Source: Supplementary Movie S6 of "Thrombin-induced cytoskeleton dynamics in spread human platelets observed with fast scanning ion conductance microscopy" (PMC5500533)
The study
The authors isolate platelets from healthy volunteers, let them spread on a dish, and record their surface topography with a nanopipet that scans without touching the cell. They test what activation agonists and cytoskeleton inhibitors do to platelet shape over time.

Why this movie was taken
One spread platelet, stimulated with thrombin (0.5 U/mL is the paper's standard dose), is imaged while 2% formaldehyde is added, so that the same cell can later be stained for cytoskeletal components. There is no fluorescence here: colour is height, from dark (low) through brown to white (high, 1.0 µm), as on the colour bar at right; the dish around the platelet appears dark blue. Single panel. The printed clock runs from 1 min to 9 min; the label "+FDH" marks formaldehyde. The paper gives about 17 s per image on average for full-size scans. Scale bar 2 µm.

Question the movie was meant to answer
How do the outline and surface height of this platelet compare over time before and after formaldehyde is added?

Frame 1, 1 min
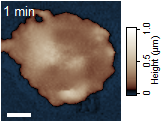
This is a human platelet, an anucleate cell fragment that has already flattened on the dish into a sheet about 8 µm across and mostly only 0.2 to 0.3 µm high. In human platelets, which carry PAR1 and PAR4 (PMC5855795), thrombin cleaves these receptors, and the resulting calcium and Rho signals drive granule release, actin assembly and myosin II contraction. Branched actin pushes the thin margin outward, integrins anchor it, and actomyosin can pull inward.

With no "+FDH" label yet, the cell should still be alive. Its scalloped edge, a tapered extension running out of the field and a small gap near the margin where the dish shows through fit a sheet that spread unevenly between adhesions, perhaps by webbing between protrusions. A broad central rise of 0.5 to 0.55 µm, with a smaller rise beside it, probably covers the gathered granules and organelles. A separate mound of roughly 0.6 µm stands close to the margin, with smaller rises along another edge; these may be ruffles, where membrane and actin lift off the substrate. The mound's abrupt straight side could mean that it moved between scan lines.

Formaldehyde crosslinks proteins and should stop actin turnover and contraction. The test is whether relief and outline, if they are changing now, freeze in place without the cell shrinking, swelling or detaching. One frame cannot show motion.

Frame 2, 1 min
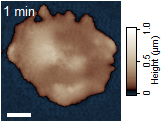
The living platelet is remodelling its margin while its centre holds still, within less than a minute since the clock still reads 1 min and no fixative label has appeared. The tapered extension has pulled back at least 0.5 µm into a blunt, thickened lobe. A low speck remains at the field edge where it had reached, perhaps a tip still stuck to the dish. Adhesion there probably gave way under tension, and the recoiling sheet piled up.

The strap of sheet outside the small gap has parted, so the gap now opens to the margin as a narrow-mouthed cleft beside a pointed lobe that grew out. Gap and cleft therefore look like two states of the same uneven edge. The smooth edge further along has broken into lobes and clefts: two lobes advanced a few tenths of a micrometre while the margin between them drew in, so protrusion and retraction run side by side with little net change in area. Local actin assembly against inward pull would produce this.

The tall marginal mound has flattened from about 0.6 to below 0.5 µm and broadened, and the rises on another edge have shifted, which supports ruffles. The central rise keeps its place, as expected for gathered organelles. This motion is the baseline for judging fixation.

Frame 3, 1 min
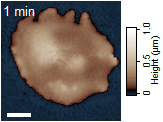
The platelet is still alive and reshaping its edge, as no "+FDH" label has appeared and almost every stretch of margin differs from the last frame. The blunt lobe left by the recoiled extension has merged into a smoother edge about 0.3 µm further in, and the speck at its former tip is gone, so that retraction has run to completion.

On the scalloped side, a narrow protrusion has shortened while sheet filled the notch beside it, making one broad lobe. This supports webbing between protrusions. The neighbouring cleft deepened as the lobe next to it narrowed and advanced.

On the far side, a thick point has pushed out about 0.4 µm between retracting edges. The raised ruffle now sits nearer its base, perhaps because an actin-rich fold travelled along the margin, though one fold could have sunk as another rose. The central rises stay put, so turnover remains mainly peripheral, probably branched actin assembly working against myosin.

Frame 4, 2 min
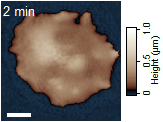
The platelet is still alive and exploring its edge: by 2 min, with no "+FDH" label, clefts have closed where lobes stood a moment ago. On the scalloped side, the tallest lobe drew back about 0.4 µm while sheet filled the clefts on both sides of it, leaving a nearly even front. One cleft survives with its base in place and its mouth narrowed by the neighbouring lobe. The sheet probably advances around such a spot, perhaps because adhesion or actin assembly is locally weak there; this is also a plausible way to form the small gap seen at the start.

Elsewhere, a small tip sharpened into a point as the margin on one side retracted and that further along the other advanced. The raised point on the opposite edge now lies about 0.6 µm further along, its hollow flank partly filled, which supports a travelling fold, although regrowth remains possible. The low rises near the margin shifted too, while the main central rise stayed put, so turnover is still mostly peripheral.

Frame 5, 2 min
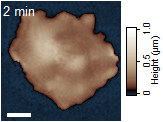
The platelet is still alive, with no "+FDH" label, and its margin keeps changing shape while the main central rises hold still. The surviving cleft has filled from its base, leaving a shallow notch. Actin assembly or adhesion was therefore weak there only briefly, if at all, and the cleft did not pinch off into a gap as I had suggested it might.

Retraction now affects longer stretches. The margin drew in on both sides of the small pointed tip, by about 0.2 µm on one side and up to 0.6 µm on the other, while sheet filled in next to the tip and turned it into a lobe with a slightly raised rim. A new bay opened beside an advancing lobe. On the opposite edge, sheet filled the hollow by about 0.5 µm as the corner next to it withdrew, so growth and withdrawal remain close neighbours, probably as actin assembly and inward pull shift in balance locally. The raised point on that edge broadened into a rim of about 0.5 µm, higher than the one around the former tip.

The low marginal rises also flattened and spread, which fits labile ruffles better than fixed organelles.

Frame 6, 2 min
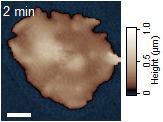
The living platelet, still without a "+FDH" label, has gathered one stretch of margin into a thick protrusion that runs out of the field, roughly 0.6 µm high. It grew from the raised rim on the edge opposite the former pointed tip, as the margin beside it drew in about 0.4 µm and lost its own low rise. That rim may therefore have been the start of this protrusion. Actin probably pushed material outward there while the flank withdrew, although the part may also have lifted off the dish: scanning sees only the upper surface.

On the scalloped side, the recent bay narrowed to a slit, its base fixed as sheet advanced around it, so the local-stall idea regains support. Nearer the protrusion, a corner lobe slid about 0.4 µm out over another bay. On the opposite flank, a lobe advanced about 0.4 µm beside a newly opened notch. The main central rises held still, so remodelling remains mainly peripheral.

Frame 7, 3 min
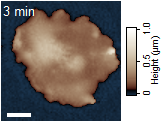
The platelet is still alive at 3 min, with no "+FDH" label, and has turned its thick protrusion into a broad, lower lobe. The tip has drawn back just inside the field, sheet has filled both flanks, and most of the part has sunk to about 0.3 µm, level with the surrounding sheet. Its height now sits in a compact mound of nearly 0.8 µm on one flank, probably membrane and actin folded up as the protrusion spread and recoiled. Such rapid flattening suits a transient ruffle or partly lifted sheet better than a stable extension.

Nearby, a deep bay closed as the lobe over it withdrew, leaving a low rise where sheet filled in. On the opposite flank, a point retracted about 0.4 µm and the rim behind it thickened, again coupling withdrawal to local height, probably because the retracting sheet piles up. A small raised point has grown elsewhere. Two clefts on the scalloped side keep their bases, and the main central rises hold still.

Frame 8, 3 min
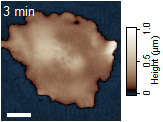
The living platelet, still without a "+FDH" label, has closed sheet over one of the two clefts on its scalloped side, leaving a small gap where the dish nearly or fully shows through. A slight notch above the gap marks the probable seam. The gap lies about 0.3 µm from the old cleft base, so this is probably the same cleft, and it revives the pinching-off idea I had set aside. The other cleft has mostly filled.

The mound has grown into a protruding fold of nearly 0.9 µm, the highest relief so far, while the margin beside it drew in about 0.5 µm, as expected if retracting membrane and actin pile up; that part may also have lifted off the dish.

On the opposite flank, the thickened rim has flattened as an extension of about 1 µm or more shot out of the field and a neighbouring lobe advanced. The rim may have stored material that actin assembly then pushed out. The raised point elsewhere spread into a lower, blunt lobe, while the main central rises held still.

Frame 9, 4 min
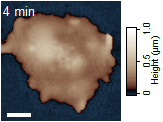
The platelet is still alive at 4 min, with no "+FDH" label, and has sealed the small gap near its scalloped margin. A low mound of about 0.4 µm, slightly above the surrounding sheet, now stands at or beside that spot, so membrane and actin probably closed over the gap and briefly piled up. This fits a gap that pinches off from a cleft and then fills. The margin outside it has smoothed as its lobes drew back, leaving one small point.

The tall fold has lost height, from nearly 0.9 to about 0.6 µm, and narrowed to a strip along the edge, while the sheet next to it thickened and a neighbouring lobe advanced about 0.3 µm. Its material probably spread back into the sheet, as expected of a ruffle.

Elsewhere a broad lobe tapered to a raised tip as its flank withdrew about 0.6 µm, and another point grew out by a similar distance. The long extension thickened, from about 0.6 to 1 µm across at the field edge, as sheet filled in along one side of its base, while the corner on its other side drew in by up to 0.4 µm. It still reaches the field edge, perhaps held by adhesion beyond it. The main central rises hold still.

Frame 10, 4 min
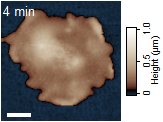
The platelet is still alive, with no "+FDH" label, and it is turning pointed margins into broad, raised-rim fronts. The raised tip opposite the sealed gap drew back about 0.6 µm while sheet filled both its sides. The resulting rounded front has a rim of roughly 0.4 µm, above the 0.2 to 0.3 µm of the sheet, probably actin and membrane lifted or folded at the edge.

The tall fold has gone and the margin under it withdrew about 0.6 µm, while a new raised rim of about 0.5 µm stands over 1 µm along, where the edge advanced about 0.4 µm. Either the fold travelled or one collapsed as another rose; both suit ruffles. Further round, a bay filled as its bordering point thickened into a lobe.

The long extension thinned and shifted sideways at the field edge by about 0.6 µm, beside a newly advanced lobe, which weakens my idea of a fixed anchor just beyond. The mound over the sealed gap sank and split, while the main central rises kept their places.

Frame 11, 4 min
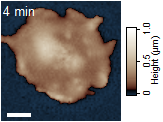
The living platelet, still without a "+FDH" label, has hauled in a long stretch of margin running from its extension round toward the far side. The lobes there withdrew by about 0.3 to 0.7 µm, roughly to the line of the cleft bases between them, leaving a smoother edge. Raised rims of about 0.45 to 0.55 µm stand just inside parts of it, as expected if the sheet is gathered in faster than it can flatten, perhaps by myosin. The neighbouring extension persists and looks thicker at the field edge, so it did not share this retraction.

On the scalloped side the reverse happened: two lobes advanced about 0.4 to 0.5 µm around a spot that stayed put, making a new cleft. This again supports a local stall in adhesion or actin assembly.

Opposite the extension, a sharp point grew beside a margin that drew in, and the raised rim there shrank back to a smaller rise near a corner. The main central rises barely moved, so turnover remains mostly peripheral.

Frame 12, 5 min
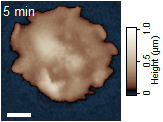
The platelet is still alive at 5 min, with no "+FDH" label, and a large fold now rises over sheet that was only about 0.25 µm high a moment ago. The fold reaches about 0.7 µm and runs from the recently withdrawn margin to about 1.5 µm inside it. The raised rim there probably grew and folded back over the cell, as inward-moving ruffles do in other spreading cells. The outline outside the fold hardly moved, so retraction alone does not explain it. My "mainly peripheral" reading was too narrow, although the main central rises still hold their place.

The long extension has withdrawn at least 0.8 µm into the field, while lobes advanced beside it, so any hold further out has probably given way. On the scalloped side, the new cleft filled completely, so any local stall was brief. Next to it, the raised tip withdrew and flattened as sheet filled most of the adjoining bay, leaving a rounded lobe and a small notch.

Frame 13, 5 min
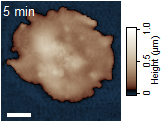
The platelet is still alive, with no "+FDH" label, and it has largely flattened the large fold within one interval. Sheet that stood near 0.7 µm is now mostly 0.3 to 0.4 µm, while two small mounds of about 0.5 and 0.6 µm remain beside the central rises, 1 to 1.6 µm in from the margin. The higher mound lies about 1.2 µm inward of the fold's former summit. The fold probably moved inward and partly merged back into the surface as its actin disassembled, though the mounds could be separate new ruffles. The margin outside it withdrew only about 0.3 µm.

The lobe on the same flank sharpened into a point that advanced about 0.5 µm, leaving the cleft beside it with its base in place, so a stall there again looks local. On the scalloped side, one lobe withdrew while sheet filled its neighbouring clefts, giving a smooth front. Further along, a lobe drew back about 0.5 µm and kept a slightly raised rim as a new point grew next to it. The main central rises held still.

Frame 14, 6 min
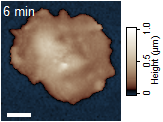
The platelet is still alive at 6 min, with no "+FDH" label, and the fold remnants appear to have moved further inward. The two small mounds left behind are gone, and a compact peak of about 0.8 µm now stands roughly 1 µm further toward the centre, with a fainter bump beside it. This supports folds that travel inward, probably carried by actin flow and perhaps gathered by myosin. The smaller central rise next to the peak keeps its place and its height of about 0.5 µm, so the peak has been added against the thick centre and is not that rise shifted or steepened. A separate new fold that rose there would look similar at this scan rate.

The pointed flank withdrew about 0.4 µm as sheet filled its cleft, including the base I took for a stall, and a raised rim now lines the new front. Further round, sheet filled another cleft and pushed out a fresh point by about 0.5 µm. On the scalloped side, the smooth front broke up again as the margin beside one lobe drew in about 0.6 µm.

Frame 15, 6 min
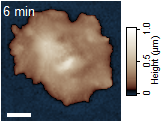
The platelet is still alive, with no "+FDH" label, and three marginal rises now lie further inside the cell, the best support so far for inward-moving folds. The raised rim behind the recently withdrawn flank has become a mound about 0.6 µm from the edge. A rise near the pointed protrusion and another behind the scalloped margin also sit roughly 0.5 to 1 µm inward, probably carried by retrograde actin flow, though new ruffles could have replaced old ones.

The compact peak beside the largest central rise has lengthened into a ridge about 1.4 µm long, still about 0.8 µm high. Its centre moved only 0.2 to 0.3 µm, so gathering against the thick centre, perhaps by myosin, fits better than continued travel.

On the scalloped side, one cleft filled while its neighbour deepened about 0.4 µm; beyond it, the margin withdrew by a similar distance. Opposite, a point retracted as the corner beside it advanced about 0.6 µm. The largest central rise held still.

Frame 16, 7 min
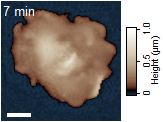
The platelet is still alive at 7 min, with no "+FDH" label, and one corner has collapsed inward by nearly 1 µm, one of its largest local withdrawals so far. A steep rim of about 0.55 µm now lines almost 2 µm of the new edge, where the sheet was much lower. The sheet was probably hauled in faster than it could flatten, perhaps by myosin, so membrane and actin piled up, though a ruffle could also have risen there. The neighbouring margin pushed out two lobes with a notch between them, and sheet filled the space between two points on the other side.

On the scalloped side, the deep cleft kept its base while its mouth narrowed, and sheet widened a small point into a broad lobe, partly filling the cleft beside it.

The ridge beside the largest central rise narrowed and its outer end shifted about 0.4 µm, so it is still being remodelled rather than simply parked. One inward-moved marginal rise sank, as expected of a transient fold. The largest central rise held still.

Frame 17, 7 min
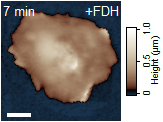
Formaldehyde is now present, but this first "+FDH" image cannot show whether motion has stopped, because the platelet changed about as much since the last frame as it did when alive. Crosslinking generally needs time, so these changes probably came before the fixative arrived or before it took hold.

The steep rim at the collapsed corner now lies about 1 µm further in and stands slightly above 0.7 µm, with the margin outside it drawn back by 0.4 to 0.8 µm, which suits continued inward pull, perhaps by myosin. The flank opposite this rim drew in by up to about 0.7 µm. On the scalloped side, sheet filled one cleft, while another vanished as the lobe beside it withdrew. A new raised rim of nearly 0.6 µm stands on the flank between that side and the far lobe, and small raised points grew on the opposite flank.

The ridge beside the largest central rise has shortened into a compact peak of about 0.8 µm and moved about 0.4 µm, onto the place of the smaller central rise, so its material probably gathered there. The largest central rise itself held, and the cell neither detached, clearly swelled nor collapsed. This shape is now the reference for testing arrest.

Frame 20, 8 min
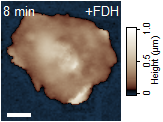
The platelet is coming to rest: after a last burst of remodelling its outline and relief have almost stopped changing, as expected if formaldehyde is crosslinking actin, myosin and membrane proteins. The area gained and lost at the edge fell from about 5 µm² in the last living-like interval to about 1 µm² in the next one, and then to about half that.

The main late event was at the blunt corner nearest the compact peak. There a narrow marginal rim became a fold about 0.8 µm high, spread roughly 1 µm along the edge and broadened inward, and the edge beneath it bulged by about 0.2 µm. This came early in the interval, and the fold then largely kept its shape. A living ruffle here usually flattened or moved on within one interval, so its persistence suggests arrest. On the far side, two small lobes advanced 0.2 to 0.3 µm before slowing, so crosslinking probably took effect over tens of seconds.

Clefts and lobes elsewhere kept their places, and the largest central rise and the compact peak held. The cell has neither shrunk, clearly swollen nor detached. Further images must show whether the stillness lasts.

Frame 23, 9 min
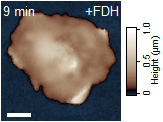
The platelet is now almost completely arrested, as expected once formaldehyde has crosslinked its cytoskeleton and membrane proteins to each other and to its adhesions. The fold at the blunt corner still stands near 0.8 µm, although living folds of this kind sank or moved within one interval. The persistent cleft, the compact peak and the largest central rise also hold, apart from a shift of about 0.1 µm shared by much of the cell, which is probably drift.

One stretch still moves: the notch between the two small lobes opened, then filled, leaving a straighter, slightly raised edge. This corrects my view that those lobes had settled. Poorly attached membrane may be flexing passively there, or crosslinking may be incomplete. The raised corner opposite also became more angular.

The cell keeps its area to about 1% and its height without visible shrinkage, swelling or detachment. Fixation has therefore held the shape present as it took effect, to 0.1 to 0.3 µm locally, which makes later staining comparable with this topography.

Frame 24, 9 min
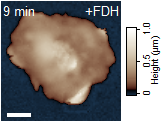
The platelet stays arrested over most of its outline and relief, with small residual movement at raised stretches of margin. The persistent cleft, the pointed flank and the largest central rise keep their places to within about 0.1 µm, and the compact peak keeps its height.

The notch between the two small lobes has reopened by about 0.3 µm, so the straightened edge there was temporary. At the opposite raised corner, the edge has become ragged and drawn in by about 0.1 to 0.2 µm. Both sites stand higher than much of the margin, so they are probably weakly attached membrane that flexes passively, which I now favour over continued actin-driven movement, although incomplete crosslinking remains possible: other cells kept taking up membrane during formaldehyde fixation (PMC5753035). The fold at the blunt corner broadened by about 0.2 µm along the edge but still stands slightly above 0.8 µm.

Without visible shrinkage, swelling or detachment, formaldehyde has preserved the overall shape and height; fine detail at raised edges is less certain.

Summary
A thrombin-stimulated platelet is a thin sheet, here mostly 0.2 to 0.3 µm high, around a thicker centre. Its margin is probably set by actin assembly pushing outward, integrins holding locally and an inward pull to which myosin may contribute. From 1 to 7 min, before the fixative label, this spread platelet kept rebuilding its edge without net growth; the visible area fell by about 6% as the sheet became slightly thicker. Lobes, clefts and points came and went by about 0.3 to 1 µm between images, and long extensions formed and withdrew. Ruffle-like folds rose to about 0.5–0.9 µm and mostly flattened or moved within one interval. Around 5–6 min a large fold sank and a compact peak of about 0.8 µm appeared beside the largest central rise, which held its place throughout, probably over gathered organelles. The first "+FDH" image, at 7 min, still differed greatly from the one before. Edge turnover then fell about fourfold in the very next image, and by 8 to 9 min the outline and most relief were nearly still, including a 0.8 µm fold at the margin, as expected if crosslinking stopped actin turnover and contraction.

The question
Before formaldehyde, outline and surface height changed in every image, as the 1, 2, 4 and 6 min frames show. Afterwards the platelet kept the shape present as the fixative took effect: the 8 and 9 min frames show most of the edge and the central relief stable to about 0.1 µm, area constant to about 1%, and mean height higher by only about 0.01 µm, so without visible shrinkage, swelling or detachment. Small changes of 0.1 to 0.3 µm continued at raised stretches of margin, and arrest came only after the first "+FDH" image at 7 min. Simple ageing or adding solution is unlikely to explain the arrest, because a thrombin-stimulated platelet in the same study kept reshaping its edge for 20 min in nocodazole, while one given the actin inhibitor cytochalasin D nearly stopped. The movie answers the question clearly for this platelet's overall shape, but only partly for fine edge detail and for cause, because it shows one cell, a short fixed period and no matched control given solution without fixative.

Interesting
First, folds seemed to move from margin to centre around 5–6 min, by about 1 µm per image, and several marginal rises lay further in at 6 min. Separate ruffles could mimic this at one image per 20 s or so. However, in the study's faster scans of another thrombin-stimulated platelet, raised bands start at the margin and can be followed inward for about 1 µm, so I am fairly confident that folds travel. What carries them, actin flow or myosin pull, is open: a platelet in blebbistatin in the same study kept moving its edge. Fast scans with labelled actin, with and without myosin or Arp2/3 inhibitors, would test this.

Second, a gap present at the start opened into a cleft; later, another cleft closed over at 3 min, left a small gap and sealed by 4 min under a low mound, while other clefts filled from the base. Platelets may advance by webbing around spots of weak adhesion. The closure is fairly clear, its cause a guess. Imaging adhesions by interference reflection or labelled integrin during scanning would help.

Third, after fixation, some raised edges still shifted while low ones held. They may be loosely attached membrane flexing passively. I am unsure, since incomplete crosslinking would look similar: in other cells, membrane uptake and shape change continued during formaldehyde fixation (PMC5753035). Longer or glutaraldehyde fixation and actin inhibition before fixing could separate these.

